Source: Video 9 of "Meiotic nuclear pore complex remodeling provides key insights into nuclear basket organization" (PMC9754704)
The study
The authors use time-lapse fluorescence microscopy of budding yeast (Saccharomyces cerevisiae, SK1 background) to follow tagged nuclear pore proteins through meiosis, and mutants to test how the nuclear basket, the part of the pore facing the nucleoplasm, is organised.

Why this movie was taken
It tests a basket protein in cells with altered Nup60, another basket protein known to recruit Mlp1 to pores. The cell carries nup60-ΔAH, which lacks the N-terminal amphipathic helix (residues 2-47) that binds the inner nuclear membrane. Mlp1-GFP marks the basket protein Mlp1; Htb1-mCherry marks histone, so chromatin. There are two panels: left, a colour merge (Mlp1-GFP green, Htb1-mCherry apparently magenta); right, one channel in grey, apparently Mlp1-GFP alone (the panels are not labelled). Live wide-field imaging in sporulation medium at 30 °C; maximum intensity projections over 8 µm; one frame every 5 min, 36 frames, no printed clock. Scale bar 2 µm (white, left panel).

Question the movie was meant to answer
Where is Mlp1 relative to the nucleus as a cell lacking the Nup60 amphipathic helix goes through meiosis, and does its distribution change at any stage?

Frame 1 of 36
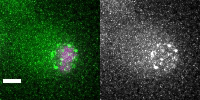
A diploid yeast cell is partway through meiosis, in which one nucleus divides twice to make four gamete nuclei. Yeast keeps its nuclear envelope through both divisions, so the nuclear pores have to be inherited or rebuilt while still embedded in the membrane. Each pore carries a nucleoplasmic basket built partly from Mlp1, a long coiled-coil protein that helps with mRNA export and with organising chromatin at the envelope. Nup60 normally ties the basket to the pore core and recruits Mlp1, while its amphipathic helix grips the inner nuclear membrane. Here that helix is missing, so the movie asks whether Mlp1 can still stay at the envelope, and whether it does so through both divisions.

At the start the cell has one undivided nucleus, about 3 µm across, with Htb1 in a single irregular mass; it is probably in prophase I, though no stage marker confirms this. Mlp1 is at the nuclear periphery, in discrete, uneven puncta around the chromatin. The puncta over the chromatin probably lie on the near and far envelope, flattened by the projection. So helix loss does not abolish peripheral Mlp1 here. The patchiness probably reflects uneven pore spacing or clustered pores rather than weakened recruitment, because undivided nuclei in the study's wild-type Mlp1 movie look equally patchy. The broad haze beside the nucleus could be autofluorescence or unbound Mlp1.

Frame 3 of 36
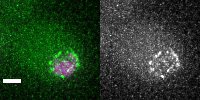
The nucleus is still undivided after 10 minutes, but its contents and envelope are being reshuffled. Htb1 goes from an elongated, uneven mass to a broader one gathered toward one side, leaving a chromatin-poor zone under the opposite envelope. In yeast prophase I, cytoplasmic actin cables pull on telomeres through a protein bridge across the envelope, moving chromosomes and deforming the nucleus within seconds. That would fit this reshuffling, although whole-nucleus rotation could give a similar view, and neither stage nor force is marked here.

Mlp1 stays at the periphery throughout. Its puncta are rearranged, with a nearly continuous arc along one flank and gaps elsewhere, but 5-minute sampling is too coarse to tell moving pores from Mlp1 exchanging between them. Mlp1 also lines the envelope beside the chromatin-poor zone, so its retention does not appear to need dense chromatin directly beneath. There is no sign yet of Mlp1 release into the nucleoplasm.

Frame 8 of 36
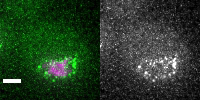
The nucleus is still undivided at 35 minutes, but its envelope is being strongly deformed. At 25 minutes a thin, beaded Mlp1 tail reached about 2 µm beyond the main chromatin mass, with no detectable Htb1 in it, and five minutes later it was gone. Such brief stretching fits the actin-driven pulling proposed earlier, acting on the envelope through attached telomeres; a thin chromatin thread inside the tail could be too dim to see.

Now the nucleus is elongated, about 4 µm long rather than 3, and Htb1 is densest in the middle. Mlp1 marks both ends, in a cluster at one and a bright punctum at the other. This could be another pull, or early spindle-driven elongation as the cell approaches meiosis I; one frame cannot decide.

Mlp1 follows these shape changes, so enough attachment to the envelope, presumably through pores, persists without the Nup60 helix. Its patches keep rearranging, but no lasting loss from the periphery is evident.

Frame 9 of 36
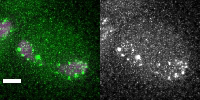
The cell has most likely entered anaphase I, with homologous chromosomes being pulled apart inside an intact, stretching envelope. Within five minutes, the single Htb1 mass has become two dimmer ones, centred roughly 5-6 µm apart. Both are drawn out toward each other, as expected if an elongating spindle drives them. This makes the elongation at 35 minutes more likely to have been the start of division than another prophase pull. The third nucleus at the edge probably belongs to a neighbouring cell.

Mlp1 goes with both daughter nuclei, as puncta around each chromatin mass. Bright puncta also lie beyond the dense chromatin, toward the middle, and may sit on an envelope bridge too faint to trace. Other work shows that Polo kinase releases Nup60 from the pore core during meiosis I, and that its helix helps it return. Peripheral Mlp1 here therefore suggests it does not need firmly held Nup60 at this moment, though Nup60 itself is not imaged. The sparser, brighter patches may reflect uneven partitioning or clustering.

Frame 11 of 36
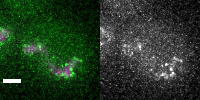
The two chromatin masses appear still joined inside one stretched envelope, so anaphase I has not yet given two separate nuclei. At 45 minutes the lower mass sent a tapering Htb1 tail toward its partner, with a string of Mlp1 puncta continuing along the gap. At 50 minutes faint Htb1 seems to fill most of that gap. The masses have also come closer, from about 5.5 to about 4 µm apart, and the lower one has bent, with an Mlp1-lined arm extending outward.

An elongating spindle would hold them apart, so the first spindle has probably shortened or broken down, letting the connected envelope relax; no spindle marker shows this. In the study's wild-type Mlp1 movie the two masses also draw back together between the divisions, so the approach fits a cell past anaphase I and is not a sign of the missing helix.

Mlp1 still outlines the masses and the arm, so it rides with the deforming envelope without the Nup60 helix. The brightest puncta of the upper mass have faded, but there is no clear gain in diffuse signal, so regrouping or a focus change is as likely as release.

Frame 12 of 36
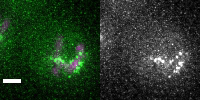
The chromatin is entering the second division. The upper mass has swung about 3 µm toward its partner, and Htb1 now forms two pairs of lobes joined by faint signal, as expected if each chromatin set is being drawn out by its own spindle. Wild-type cells in the same study pass through the same stage, with lobes emerging from a gathered central mass at the start of anaphase II. It comes only three frames after anaphase I, nominally 15 minutes, whereas those wild-type movies take about nine frames, or 45 minutes. The cell is either unusually fast or was sampled less often than every 5 minutes.

What is new is where Mlp1 sits. It no longer outlines all the chromatin, but clusters between the left-hand lobes and along the lower flank of the right-hand pair, leaving the outer lobes nearly bare. In normal meiosis II, core pore proteins are left outside the departing chromatin, and basket proteins briefly stay with them (PMC6711709). Mlp1 here may share that path while still pore-bound, and wild-type Mlp1 shows the same bare lobes, so helix loss does not explain it. The brighter puncta argue against wholesale Mlp1 release at this moment.

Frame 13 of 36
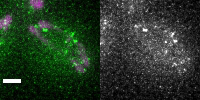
The cell is in anaphase II and has drawn its chromatin out to opposite ends, about 6-6.5 µm apart. Two Htb1 masses sit side by side at one end and two elongated limbs at the other. Faint Htb1 runs from the first pair toward the second, as if two roughly parallel spindles were each pulling one chromatin set apart, with trailing chromatin still stretched between the ends.

Mlp1 has split into different settings. Its brightest patches lie against the first pair of masses and midway along one side, where Htb1 is weak; dimmer puncta mark the far limbs. The midway patches could be pore-bound Mlp1 left behind as chromatin departs, while the others are still travelling with it. Wild-type Mlp1 also leaves puncta midway at this stage, so the lag is not peculiar to the helix mutant. Diffuse signal between the ends could be released Mlp1, but cell background or out-of-focus light could also explain it.

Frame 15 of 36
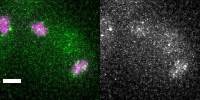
The cell has finished pulling its chromatin apart in meiosis II and is forming gamete nuclei. By 65 minutes the trailing Htb1 between the ends had disappeared and the limbs had compacted into a pair at each end. At 70 minutes one pair is still resolved, while the other appears as a single mass, probably two nuclei overlapping in projection. The sets lie about 6 µm apart.

Mlp1 has changed with them: the bright midway patches are largely gone, leaving a haze with a punctum or two, while many fine puncta cover the chromatin, more strongly on the resolved pair. The diffuse signal between the ends was about a tenth higher at 65 minutes than when the lobes first formed, and has already begun to fall. In normal meiosis II basket proteins stay outside the chromatin only briefly and largely return to the nascent nuclei within about 30 minutes (PMC6711709), so some Mlp1 has probably been released and recruited again, or never left the chromatin. The wild-type Mlp1 cell passes through the same haze-plus-puncta state, so this step does not need the Nup60 helix. The remaining haze could be released Mlp1, material in the discarded compartment or cell background; no core pore marker distinguishes these.

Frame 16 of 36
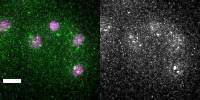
The cell has now formed four separate gamete nuclei, as expected from meiosis II, and the merged mass at 70 minutes was two nuclei overlapping. Each Htb1 mass is compact, roughly round and just over 1 µm across, and the partners within each end pair have moved about 3 µm apart. In normal sporulation, a prospore membrane closes around each nucleus at about this stage, which may help spread them, although no membrane is marked here.

Mlp1 is present on all four nuclei, but unevenly. The lowest carries two bright foci, the left one has scattered puncta, and the uppermost has only weak diffuse signal. Its return to gamete nuclei therefore does not strictly need the Nup60 helix, though recruitment may be slow or partial. A few puncta lie just off the chromatin, one beneath the uppermost nucleus. They could be Mlp1 in the discarded nuclear compartment, or on envelope extending beyond the histone signal. The central haze is less distinct, but cell background still prevents a firm reading.

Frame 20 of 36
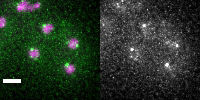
The four gamete nuclei keep Mlp1 but concentrate it unevenly. At 75 minutes only the lowest nucleus had strong foci. By 95 minutes all four carry a bright spot at or near the chromatin edge, with weaker signal over the rest. These spots are not yet settled: the lowest nucleus has held one throughout, whereas foci on the other three have come and gone from one time point to the next. The foci also change side while the nuclei stay compact and separate, so either the nuclei turn or the Mlp1 clusters move or re-form.

This points to altered organisation rather than slow recruitment alone. The study's wild-type gamete nuclei usually carry several puncta of similar brightness around their edge, not one that outshines the others. In vegetative cells lacking Nup60, Mlp1 typically mislocalises to nucleoplasmic foci (PMC13490735), so losing the helix may leave too little Nup60 at gamete pores to spread Mlp1 around the envelope. Clustered pores, or Mlp1 next to a histone-poor nucleolus, could look the same without a pore or nucleolar marker. The off-chromatin punctum near the uppermost nucleus did not persist, so its fate is unclear.

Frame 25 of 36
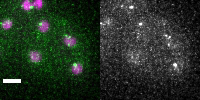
The gamete nuclei have not spread Mlp1 around their envelopes: at 120 minutes, 45 minutes after four separate nuclei were resolved, Mlp1 is still mostly in a few foci over weak, grainy signal. The nuclei stay compact and well separated, so the clustering is not just a brief step at the end of division.

The nuclei do not behave alike. The lowest nucleus keeps a bright focus throughout, sometimes with a smaller companion, whereas the left nucleus gains and loses its focus and now has only diffuse signal. The right nucleus went from one large cluster at 115 minutes to three puncta. Mlp1 assemblies therefore probably split and regroup, although focus changes could hide some. Foci also switch sides between consecutive time points, which nuclear rotation could explain.

Some foci lie just outside Htb1 and others over its edge, fitting clusters at the envelope or beside histone-poor nucleoplasm. Nuclei in the neighbouring cell carry similar foci, so this is not peculiar to one cell.

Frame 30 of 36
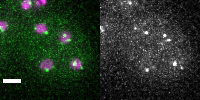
The four gamete nuclei still hold Mlp1 in a few assemblies at 145 minutes, and these keep forming and dispersing. The left nucleus, which lost its earlier foci and had only grainy signal from 120 minutes, regains a focus at its edge by 140 minutes and has one at 145. The projection spans 8 µm, so a focus simply drifting in depth is less likely than scattered or newly imported Mlp1 gathering there.

The lowest nucleus keeps one large and one small focus from 125 minutes, and the right nucleus usually shows two from 130 minutes. Such pairs persist as separate assemblies, although their spacing varies, so rigid rotation alone cannot explain the movement; clusters probably also slide along the envelope or exchange Mlp1. Most sit at or near the Htb1 edge, consistent with attachment to the envelope.

The left nucleus also drifts about 1.5 µm toward the lowest one, so the gametes are not yet fixed in place. In this helix-mutant cell Mlp1 is retained, but it does not settle into the several similar puncta around the edge seen in the study's wild-type gametes.

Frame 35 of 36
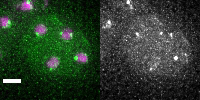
The gamete nuclei keep Mlp1 in changeable clusters, while the mother cell's general signal rises abruptly. From 165 minutes, and more strongly at 170, a haze fills the cell up to a rounded border: signal outside the nuclei, nearly flat until 160 minutes, climbs by about a third in two frames, with only a small rise beyond the cell and no rise in the Htb1 background. Vacuolar lysis, which in normal yeast gametogenesis comes several hours after the divisions and destroys material excluded from the gametes (PMC6711709), could spread GFP or autofluorescence this way. Without a vacuole marker, spore maturation or a focus change remains possible, and the foci argue against wholesale Mlp1 release.

The left nucleus shows that clustering is reversible: its focus broke into puncta by 150 minutes, regrouped at 155, formed a short streak at 160, and is weak again at 170. The uppermost nucleus went from an arc of puncta at 155 to one main focus. The lowest nucleus now holds a bright focus just outside Htb1, fitting an envelope site.

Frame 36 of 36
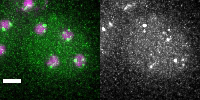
The gamete nuclei are still regrouping Mlp1 at 175 minutes, 100 minutes after four nuclei were resolved. The uppermost nucleus held its main focus on one edge at 170 minutes; now a bright focus with a small companion sits on the opposite edge, over 1 µm away, while the nucleus has barely moved. It may have turned, or Mlp1 may have slid or reassembled. The right nucleus goes from two foci to several around its edge, and the lowest nucleus, now level with the left one, keeps its bright focus while two companions strengthen across the chromatin. The cell-wide haze persists, so its origin remains open.

Overall, Mlp1 stays peripheral before division, changes distribution during meiosis II, and is on all four gamete nuclei afterwards, but in a few dominant clusters. Gamete nuclei in the study's wild-type Mlp1 movie do not have an even rim either; they carry several puncta of similar brightness, and their brightest spot takes a smaller share of the signal. The clustering therefore goes with helix loss in this comparison, but it rests on one cell of each genotype, and no pore marker shows whether the clusters are pore-bound.

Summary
A yeast cell divides its nucleus twice without dismantling the envelope, so pore components must be inherited or rebuilt along the way. At 0 minutes Mlp1 dots the periphery of one nucleus, although Nup60 lacks its membrane-binding helix. Mlp1 stays with the envelope as it deforms and sends out a brief tail at 25 minutes. By 40 minutes, in probable anaphase I, Htb1 has split in two, with Mlp1 puncta around both masses and larger foci between them. The masses draw together, then around 55-60 minutes chromatin moves apart again in anaphase II, while some bright Mlp1 patches lag midway. At 70 minutes a central haze remains and fine puncta lie over the chromatin. Four separate nuclei are resolved at 75 minutes. They keep Mlp1 until 175 minutes, mostly in a few foci that split, fade, regroup and change sides. A general haze fills the mother cell from 165 minutes; vacuolar lysis is one possible cause. These times assume 5-minute frames. The two divisions lie only three frames apart, against about nine in the study's 5-minute wild-type movies and three in its 15-minute Nup60-ΔAH movie, so real times may be longer.

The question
Largely answered for this cell. Mlp1 is peripheral before division (frame 1), as patchy as in wild type, and remains with both chromatin masses during the probable first division (frame 9). Its distribution changes most during meiosis II: patches lag between separating chromatin (frames 12-13), then give way to a haze and chromatin-associated puncta (frame 15). The study's wild-type Mlp1 cell does the same, so this step does not depend on the helix. The difference comes afterwards. All four gamete nuclei carry Mlp1 (frames 20-36), but the brightest spot, in about a tenth of the nuclear area, holds about 32% of nuclear signal, against 22% in wild type, where several similar puncta ring each nucleus. The intact helix is therefore not needed for Mlp1 to occupy gamete nuclei, but probably helps distribute it. One cell per genotype and no core-pore marker leave cause, and whether the foci are pore-bound, open.

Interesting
1. Nuclei sharing one cytoplasm organise Mlp1 differently: at 120 minutes the left nucleus is diffuse while the others have foci, and it has a focus again at 175. Local recruitment or pore clustering may vary. I am fairly sure of the difference, unsure of its cause. Many wild-type, helix-mutant and nup60Δ cells with a core-pore marker, faster 3D imaging and photobleaching would test this.

2. Mlp1 may take two routes in meiosis II, some travelling with chromatin and some left between the sets before fading to haze. Diffuse signal rises briefly at anaphase II here and in the wild-type Mlp1 cell, as release would predict. Confidence is moderate, because cell background contributes. Photoconverting Mlp1 in the midway patches, with a core-pore marker, would show whether it reaches gametes or is discarded.

3. The tail at 25 minutes carried Mlp1 but no clear Htb1, so pulled envelope may keep basket protein away from bulk chromatin. Similar tails carry Pom34, a transmembrane pore protein, and Nup60 in the study's other movies, so this is probably pore-bearing envelope and not a mutant effect. Confidence in that is fairly high, but low on the force, although actin-pulled protrusions with or without a chromosome are known in prophase (PMC8656277). A membrane marker, a telomere label and brief actin inhibition would test it.

